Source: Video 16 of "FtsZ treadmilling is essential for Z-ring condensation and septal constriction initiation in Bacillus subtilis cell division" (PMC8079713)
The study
The authors image the division protein FtsZ in live B. subtilis and use fast drug addition to ask what FtsZ filament dynamics do at each stage of division. FtsZ filaments assemble at mid-cell as a band called the Z-ring.

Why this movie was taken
The main experiments use the FtsZ inhibitor PC190723. This one repeats the assay with PC58538 (PC58), a non-benzamide FtsZ inhibitor with a different mode of action, to check whether the effects are specific to the first drug. The single grey channel is FtsZ-GFP (most likely strain SH130, FtsZ-GFP expressed from the native locus). Rod-shaped cells lie flat in a microfluidic device under continual flow, probably in rich medium at 37 °C. The printed clock (hours:minutes) runs from -00:10 to 00:57, about 1 min per frame; zero is probably drug arrival, but this is not stated for this movie. The label "+PC58" is absent from the first frame and present in the last. Scale bar 5 µm.

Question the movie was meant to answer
What happens to Z-rings at different stages of division, and to the cells, after PC58 is added?

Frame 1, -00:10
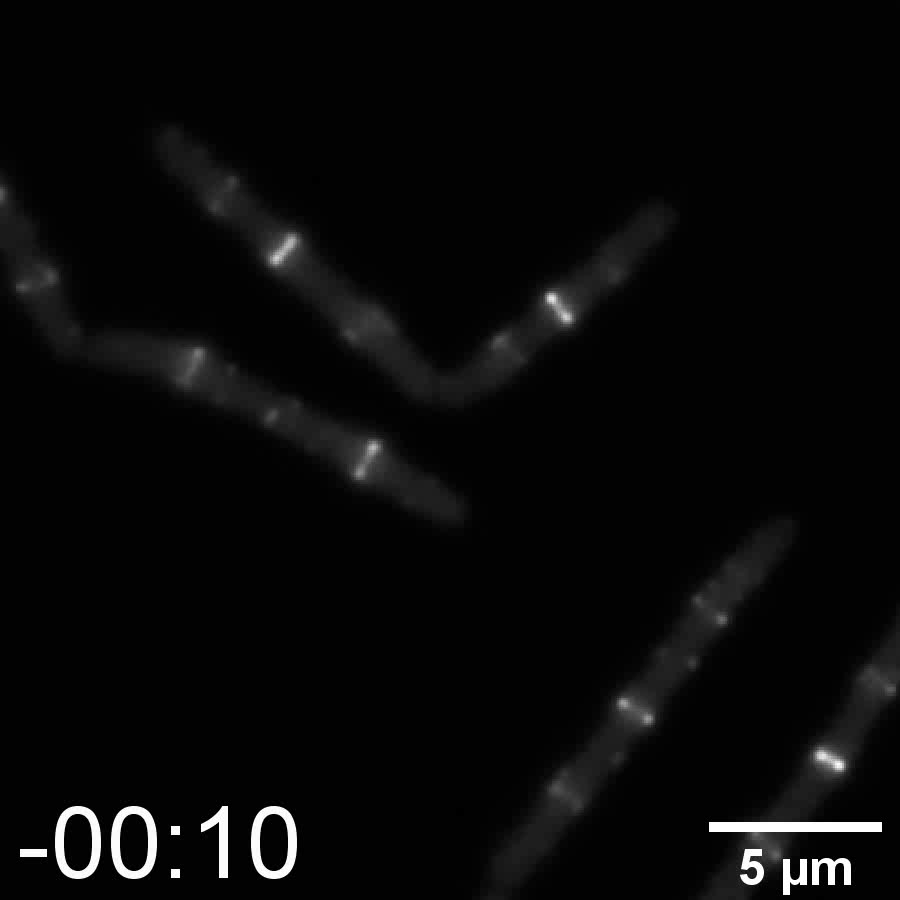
These *B. subtilis* rods are dividing in rich flow, and each chain carries Z-rings of several ages at once. FtsZ, a tubulin-like GTPase, polymerises into short filaments on the inner membrane, anchored by partners such as FtsA. From other work, these filaments treadmill, gaining subunits at one end and losing them at the other. This helps loose filaments condense into a tight mid-cell ring, which then recruits the enzymes that build the septal wall. PC58, not yet labelled as present, will test which of these stages still depends on FtsZ dynamics.

Before drug, FtsZ-GFP forms tight, bright bands across several cells. They often end in two bright spots because a ring lying across a flat rod is seen edge-on, with more fluorophore along the line of sight at its sides. Between them lie faint, patchy or broader bands, probably nascent rings still gathering filaments. The bright ring in the rightmost chain spans less width than most others, so it has probably begun constricting. The dim haze filling the cells is FtsZ outside rings, the pool that exchanges with them. The sharp bends probably mark finished septa where daughters remain joined, with no Z-ring left there. A single frame cannot show treadmilling itself.

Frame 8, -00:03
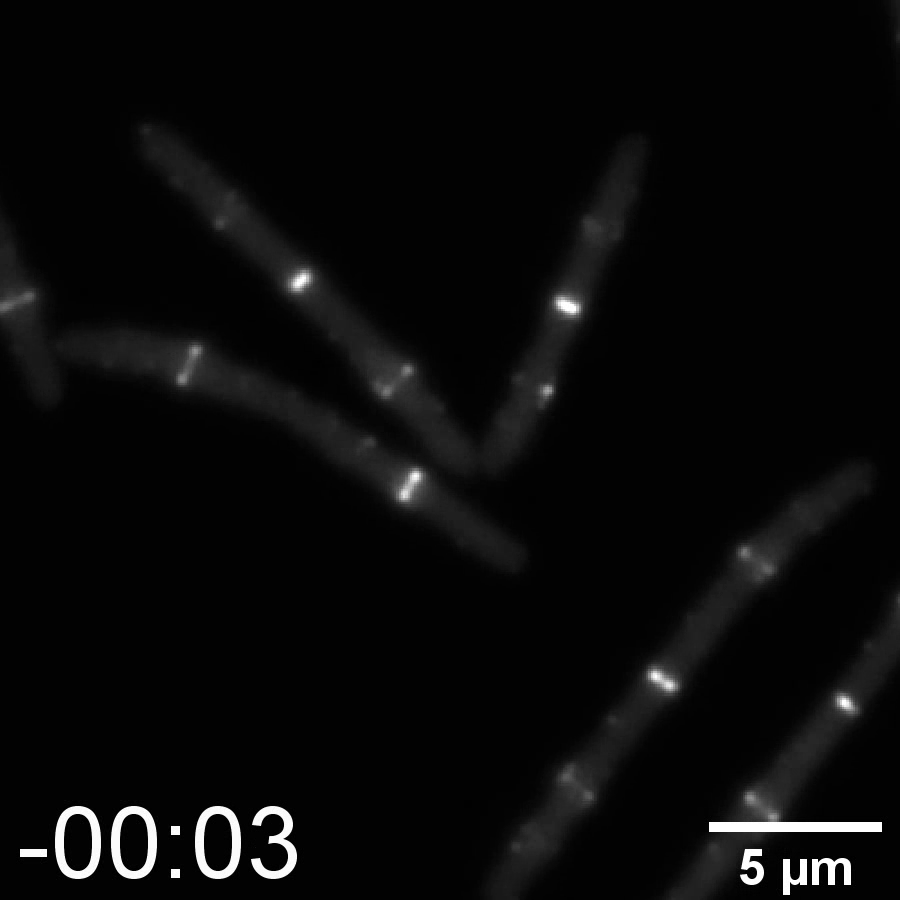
Division runs normally here, and rings of different ages follow different paths before any drug label appears. The brightest rings are constricting: in both arms of the V-shaped chain, FtsZ-GFP shrinks from a bar with two ends to a short, intense spot, and the rightmost chain's ring narrows further, supporting the earlier guess. The septum is presumably growing inward, carrying FtsZ at its leading edge. Part of the brightening is probably the same filaments packed into a smaller circumference.

Younger bands narrow along the cell axis instead. The loose band nearest the V's bend and the patchy one at the left edge become sharper, still full-width rings, as expected if treadmilling filaments are bundling. Fainter spots elsewhere come and go without settling.

The rods also lengthen fast; the lower-left chain and the V's arms gain roughly a quarter in seven minutes, which implies a doubling time of about 20-25 min. The bends open into gaps between rounded poles, supporting the finished-septum reading, with wall hydrolases probably splitting the daughters. This is the baseline for judging PC58.

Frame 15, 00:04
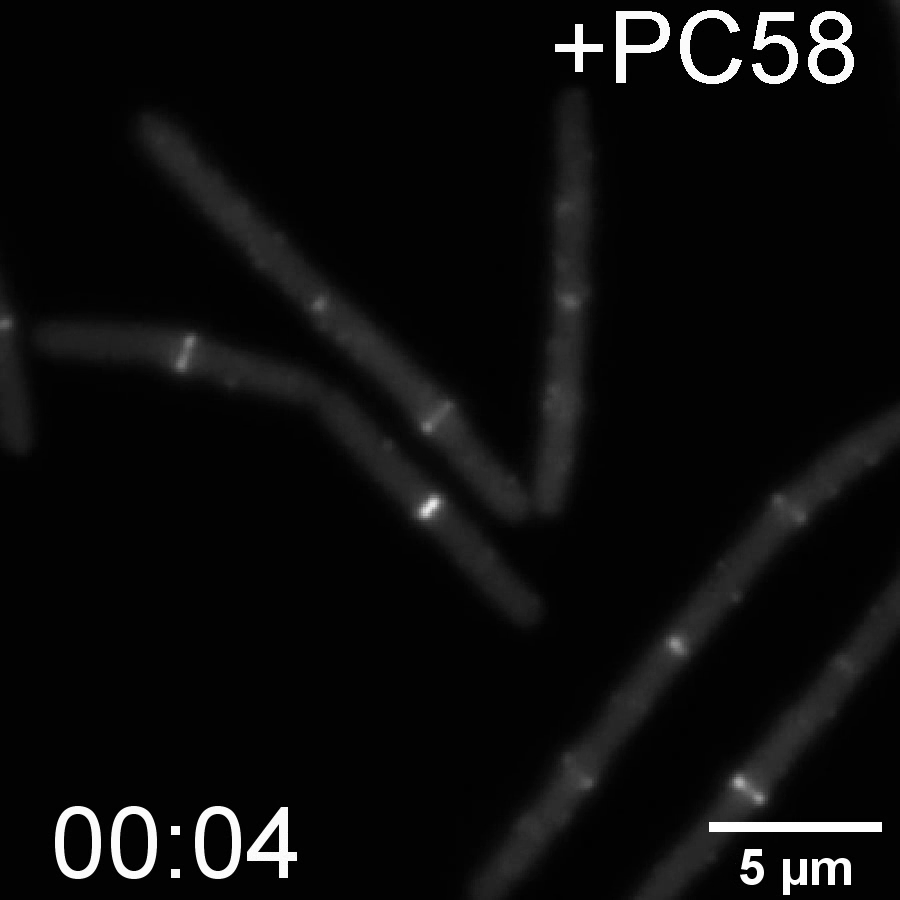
FtsZ leaves the most advanced rings abruptly around the time PC58 is due, and the cytoplasmic pool rises. Two of the three small, intense rings (the V's left arm and the rightmost chain) were already losing signal, but these two and the V's right-arm ring all drop by half or more between -00:02 and 00:00. Over the same minutes the cytoplasmic FtsZ-GFP climbs by about a fifth and then stays up, as expected if filaments release subunits. Each ring could be finishing normally as its septum closed, but the shared timing suggests first contact with drug, a minute or so before its label; a brief focus shift could contribute.

Constriction continues after the label. The lower-left chain's bright ring shortens from a two-ended bar to a compact bar and stays intense, while the neighbouring long chain's ring shrinks to a dimmer spot.

Some younger bands still tighten: the V's left-arm band is sharpest at 00:02-00:03, about 0.4 µm along the cell axis, and the rightmost chain's second band becomes a crisp, full-width bar. Loose bands in the V's right arm have nearly faded at 00:04, though they flickered before. The V's arms lengthen by about 15%, less than in the previous seven minutes, so growth continues but may be slowing.

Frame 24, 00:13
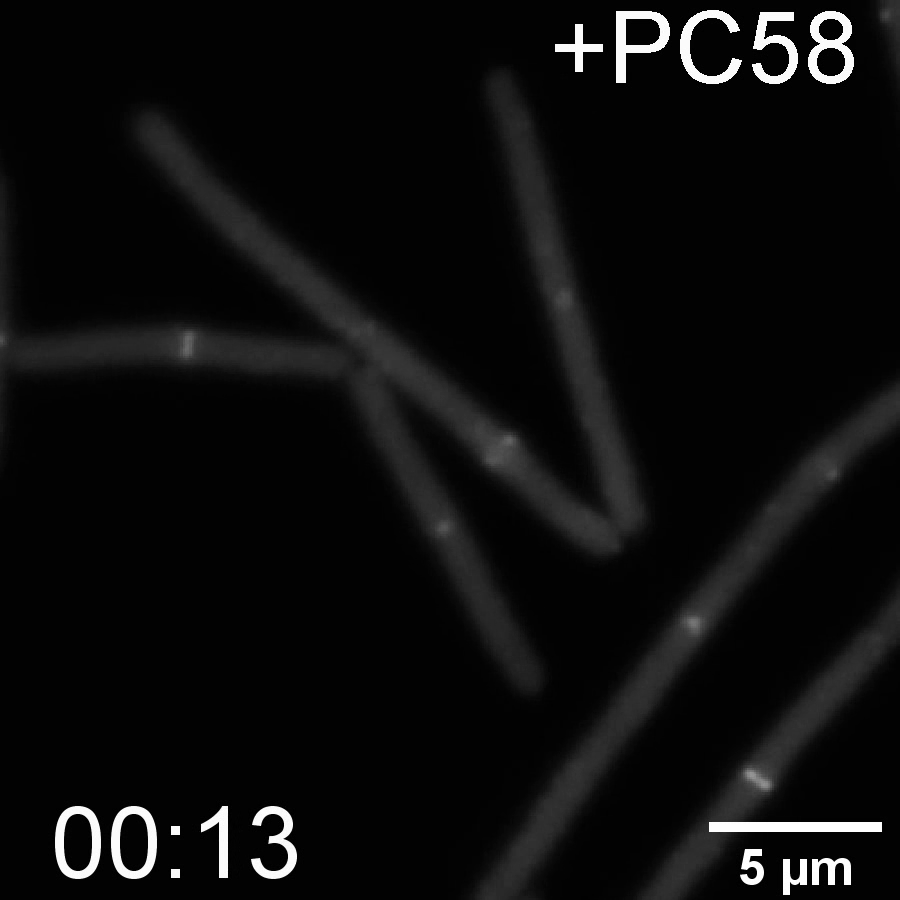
PC58 now separates Z-rings by stage: rings already closing keep going, while younger ones come apart. In the lower-left chain, the bright bar shrinks to a spot by 00:08 and is faint by 00:13, so this ring probably completed constriction with drug present. Its neighbour beyond the bend starts to narrow after about 00:07, and the rightmost chain's two-ended ring draws into a slightly shorter bar. Their septal synthases are probably engaged and no longer need normal FtsZ dynamics; in another study, B. subtilis rings survived depletion of free FtsZ once the septal synthase PBP2B had arrived (PMC7921118).

The V's left-arm ring instead stays full width and loosens along the cell axis, from about 0.4 µm at 00:04 to 0.7 µm by 00:09-00:11, reversing its earlier condensation. In the long chain, the lower band disappears and the upper one leaves a small side spot, while its constricted ring persists as a compact point. The scattered filament-like spots also thin out while the cytoplasmic FtsZ-GFP stays about a quarter above its pre-drug level, so bleaching is not the cause; PC58 probably prevents filaments from bundling or persisting.

Growth continues, with the V's left arm about a sixth longer, yet no new band condenses. The lower-left chain's bend opens as daughters part, probably at a pre-drug septum.

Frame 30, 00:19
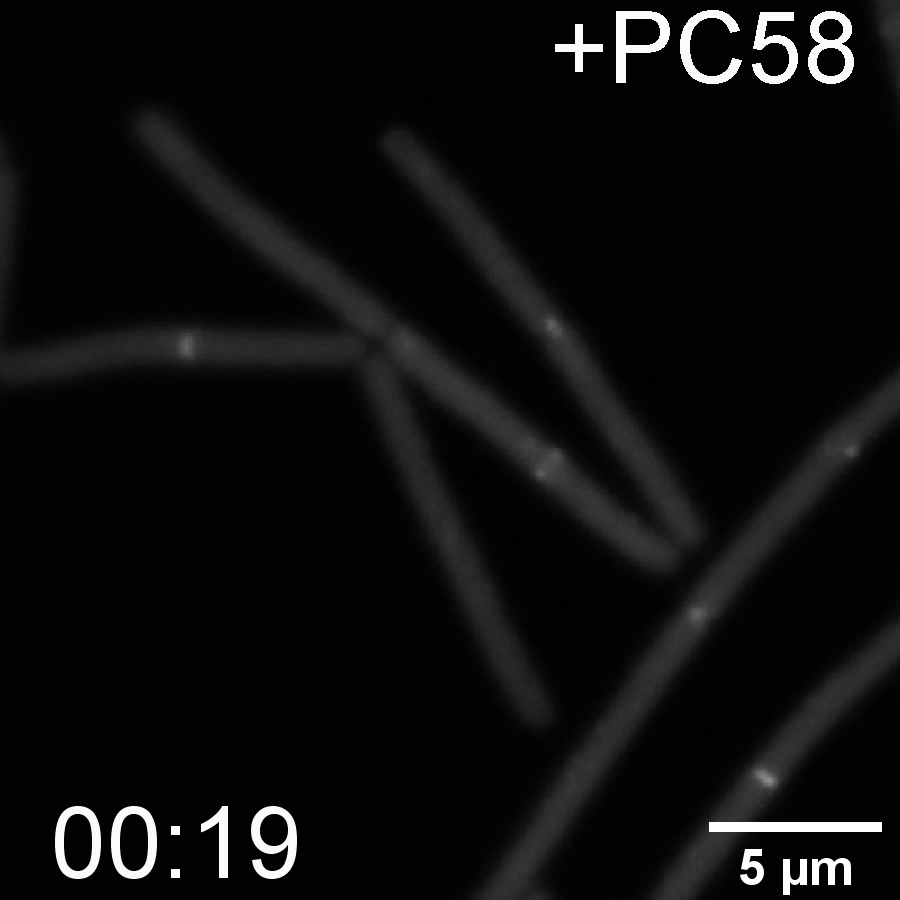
Constriction carries on after nearly 20 minutes of PC58, but only where it had already begun. Beyond the bend of the lower-left chain, the ring contracts from a nearly full-width bar to a compact one, and the rightmost ring shortens too. The lower-left spot fades until it is gone by 00:19, as expected if a finished septum releases its FtsZ, though no daughter separation is visible there yet. Committed septal synthesis therefore probably continues with FtsZ dynamics impaired.

The V's left-arm ring stays full width, loose along the axis and slightly dimmer. The drug seems to stall it: filaments remain at the site but neither recondense nor constrict. The V's right-arm spot brightens modestly without forming a band, so it may be remnant or aggregated FtsZ rather than recovery.

That left arm gains nearly another tenth in length. Where it crosses the bend, a faint dark line appears, possibly daughters parting at its pre-drug septum, although overlapping cells obscure this.

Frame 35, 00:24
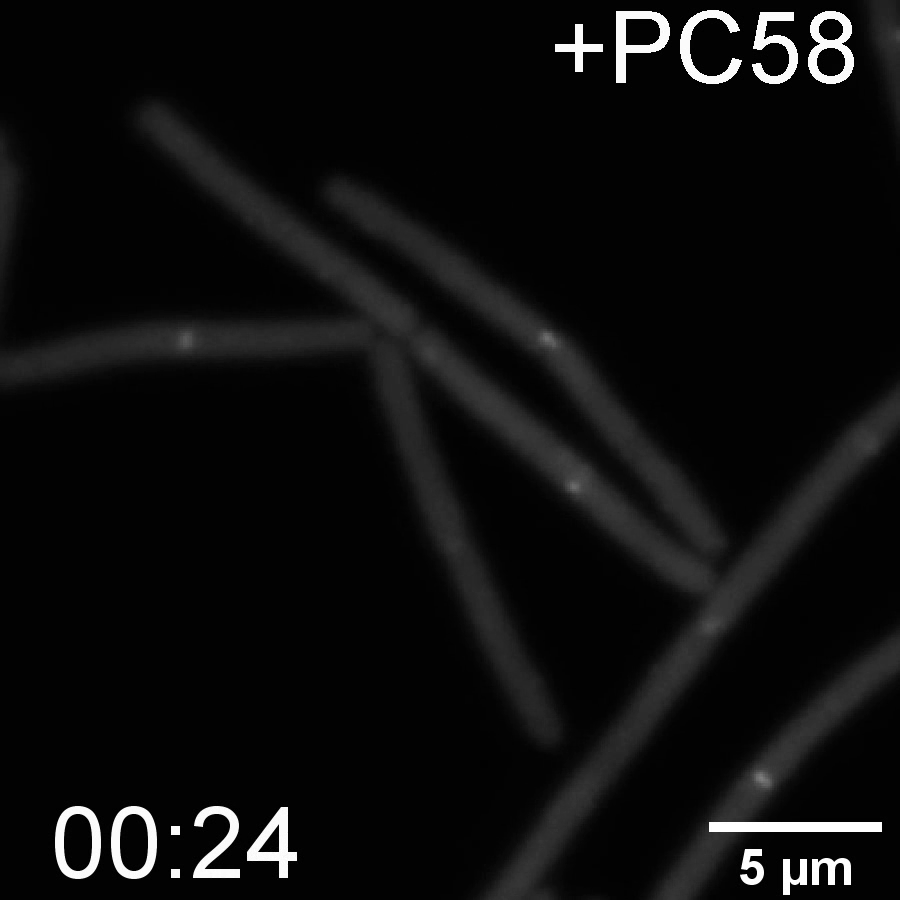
PC58 now pushes the two classes of ring further apart. In the horizontal cell of the lower-left chain, the constricting ring closes from a short bar to a dim spot, and the rightmost chain's ring contracts to a compact point. Both continue inward more than 20 minutes into drug, so septal synthesis is probably driving closure without needing normal FtsZ dynamics.

The V's left-arm ring, which I called stalled, is instead disassembling: it loses its two-sided form and ends as one off-centre spot, with no sign of a narrowing circumference. Its filaments have probably dispersed or clumped. The long chain's spots also dim while the cytoplasmic haze persists.

The left arm's dark line widens into a gap with offset poles, supporting separation at a pre-drug septum. The right arm kinks at its persistent spot, perhaps because a finished septum acts as a hinge, although flow could bend it. Both arms lengthen by about 5%, so growth continues without new Z-rings.

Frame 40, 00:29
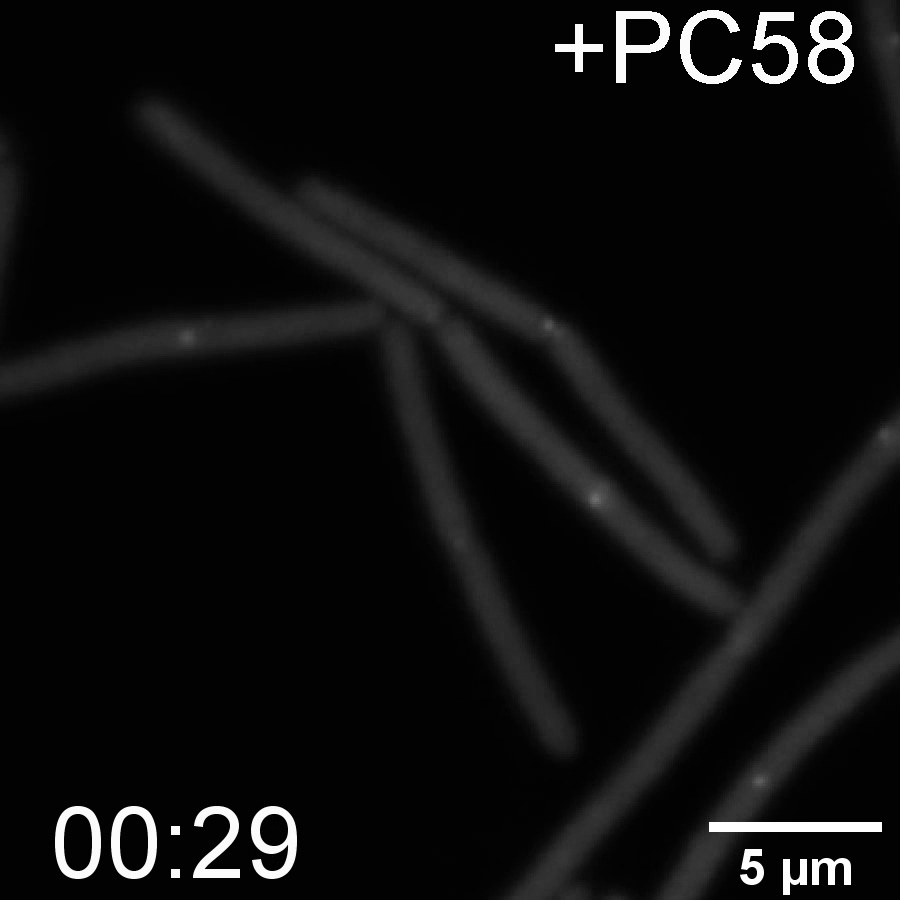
The last closing rings are now giving up their FtsZ. In the rightmost chain, the compact point fades steadily to a small weak spot, and the horizontal cell's spot dims too. Neither spreads back out, so both have probably reached the end of closure and are shedding filaments as the septum seals, though without a wall marker septum completion is inferred.

The V's left-arm site behaves differently: its off-centre cluster persists, flickering between one spot and a spot with a fainter partner, but neither tightens nor closes. PC58 has probably left a residual clump there, not a working ring. The long chain's weak spots flicker without building a band.

In the V's right arm, the kink sharpens while its spot dims, strengthening the finished-septum hinge reading. The left arm's gap also opens further. Cells lengthen by roughly 5% more without forming new Z-rings, so growth is increasingly uncoupled from division.

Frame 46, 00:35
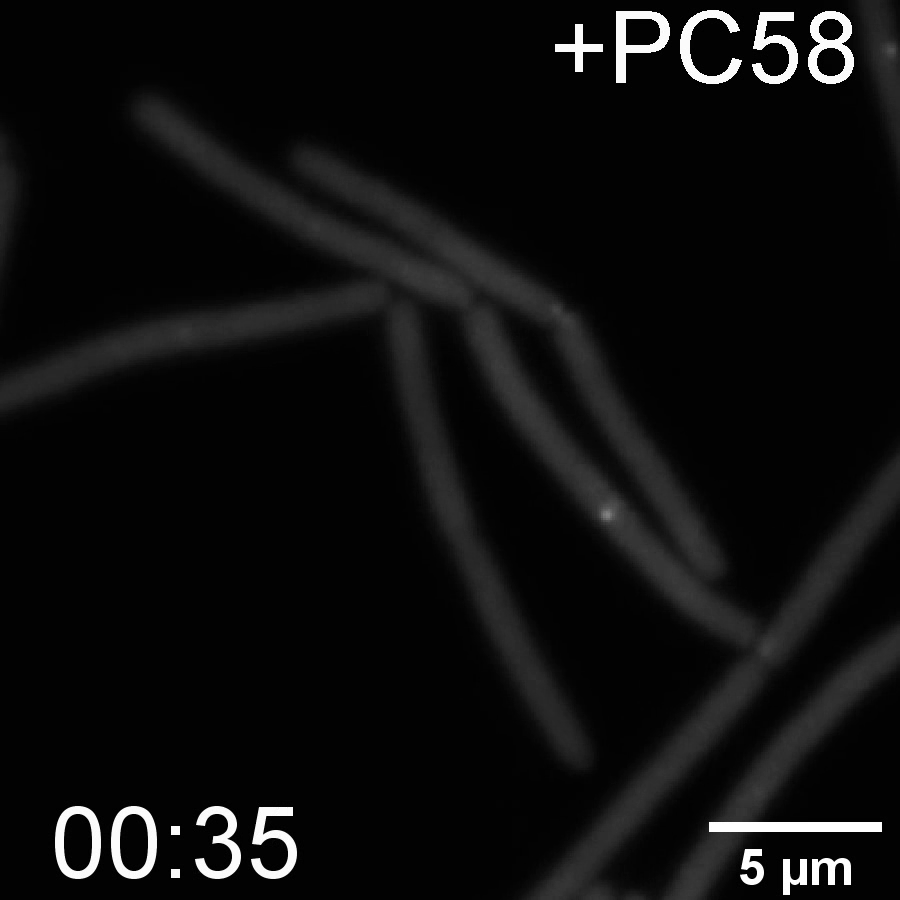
The late constricting rings finish emptying. The rightmost chain's weak FtsZ-GFP spot drops within the first few minutes and is nearly lost by about 00:33, and the horizontal cell's spot fades more gradually to a trace by 00:35. Neither re-forms, which supports the view that these rings closed under PC58 and then released their FtsZ. Bleaching alone would not explain this, since the left-arm cluster stays bright.

That cluster remains one compact, off-centre point, without spreading into a band or pinching the cell. It is probably filaments trapped in a clump rather than a working ring.

The V's right arm bends further at its old division site, where only weak specks remain, as expected if daughters hinge there while wall hydrolases split the septum. The left arm's gap also widens. The long chain begins to bend where the left arm's pole presses on it. The faint spot there appears to be the remnant of the chain's own constricted ring, which could be followed along the cell before that pole reached it, so the chain is probably hinging at the septum that ring made.

Measurable cells lengthen by about 6% with no new Z-rings, so growth continues while new division stays blocked.

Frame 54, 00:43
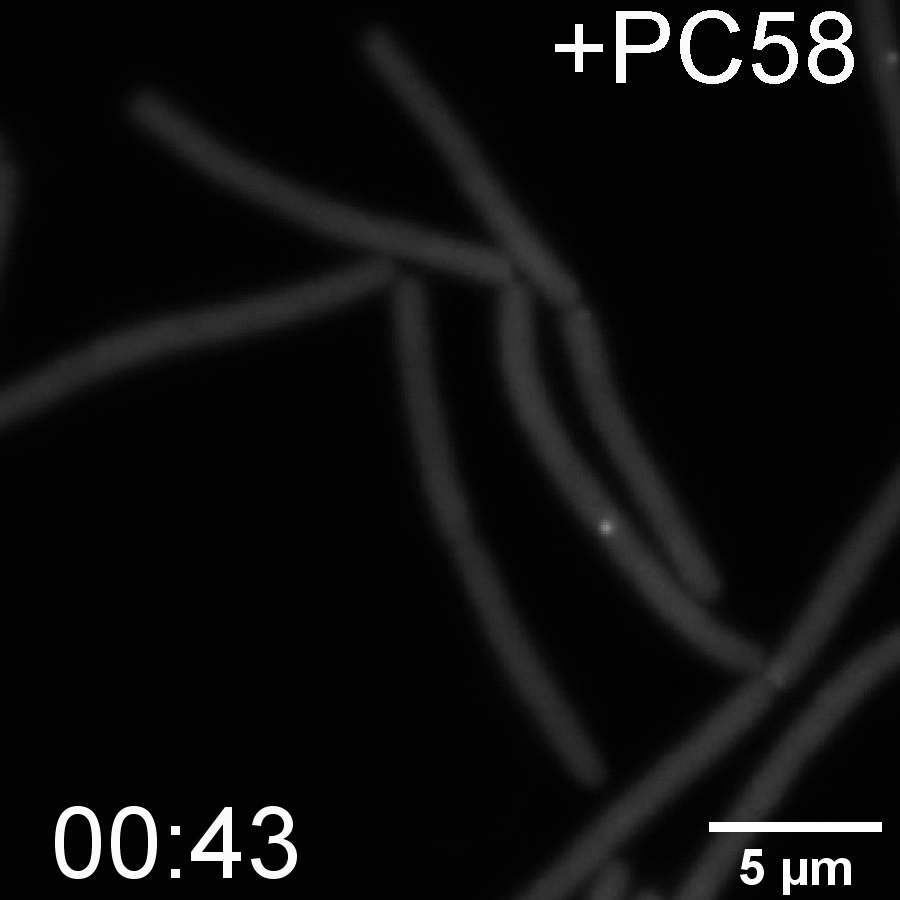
The V's right arm now splits at its old division site, 40 minutes or so after its ring emptied near clock zero. The outer daughter swings away from its neighbour, while a dark gap opens between two poles with faint FtsZ-GFP specks, one remaining on the inner daughter's pole. The swing largely straightens the kink, so the angle probably reflects flow or crowding on a loose hinge. Septal wall was probably made earlier and hydrolases are cutting it now, a late step that needs little or no FtsZ.

The long chain parts in the same way: a dark seam and a rounded end appear beside the remnant of its ring, which had shrunk to a spot as the drug arrived. The left arm's pole presses on this point and may add push to the bend.

The horizontal cell's last trace is lost without a gap there. Its lower-left partner shows only a slight pinch where its ring closed under drug; separation may simply lag.

The left-arm cluster stays compact without a band. Cells lengthen about 5–10%, still with no new Z-rings, and the left arm's inner cell bows more.

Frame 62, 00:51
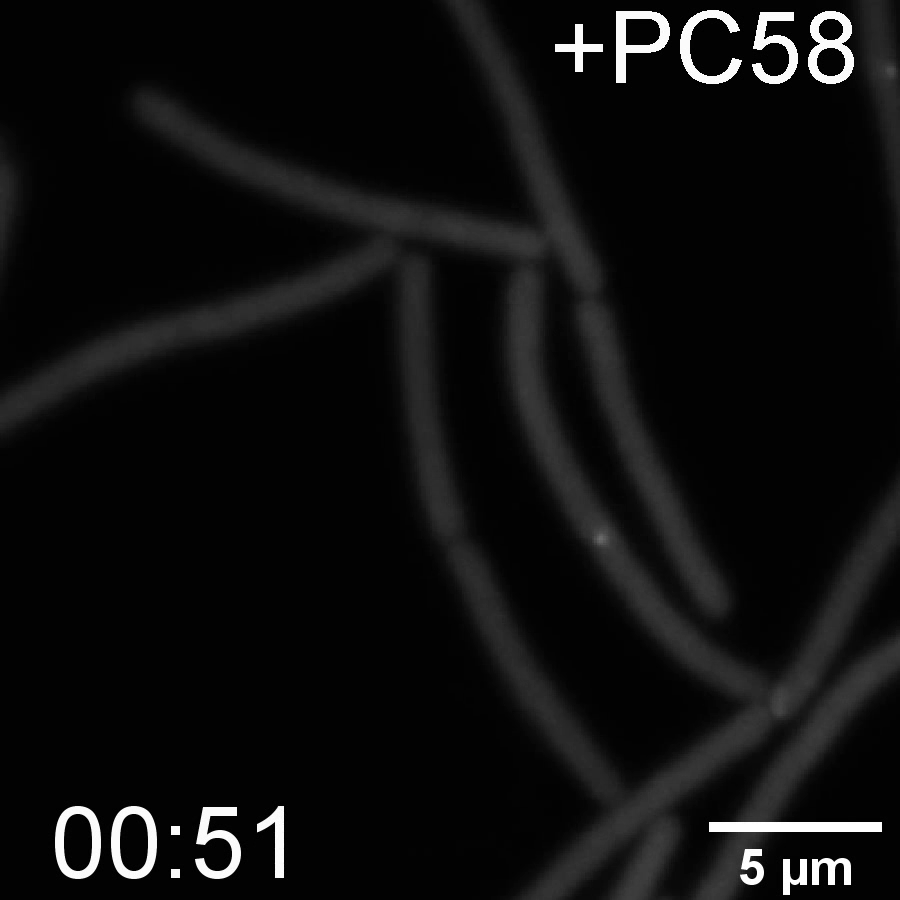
Separation now reaches a septum that was probably finished under PC58. Midway along the descending cell of the lower-left chain, the slight pinch at 00:43 turns within a minute or two into a notch, with a dark line across the cytoplasmic FtsZ-GFP and a small offset between the halves. This appears to be where that chain's bright ring shrank and emptied by 00:13. The lag of 30 minutes or so fits slow wall cutting by hydrolases and supports the earlier inference that the closing ring completed its septum in drug.

The long chain bends more sharply at its own split, where the left arm's pole meets it, and the FtsZ-GFP spot sits at the end of one daughter. This supports a septal hinge, with growth perhaps adding push; overlap with the neighbouring pole may add to the spot's brightness. The V's right-arm gap also clears as its polar specks fade.

The left-arm cluster persists, somewhat dimmer, without becoming a ring. Its cell, now about 14 µm long, and the descending pair lengthen by roughly 5–10% with no new Z-rings: old divisions finish, but none begin.

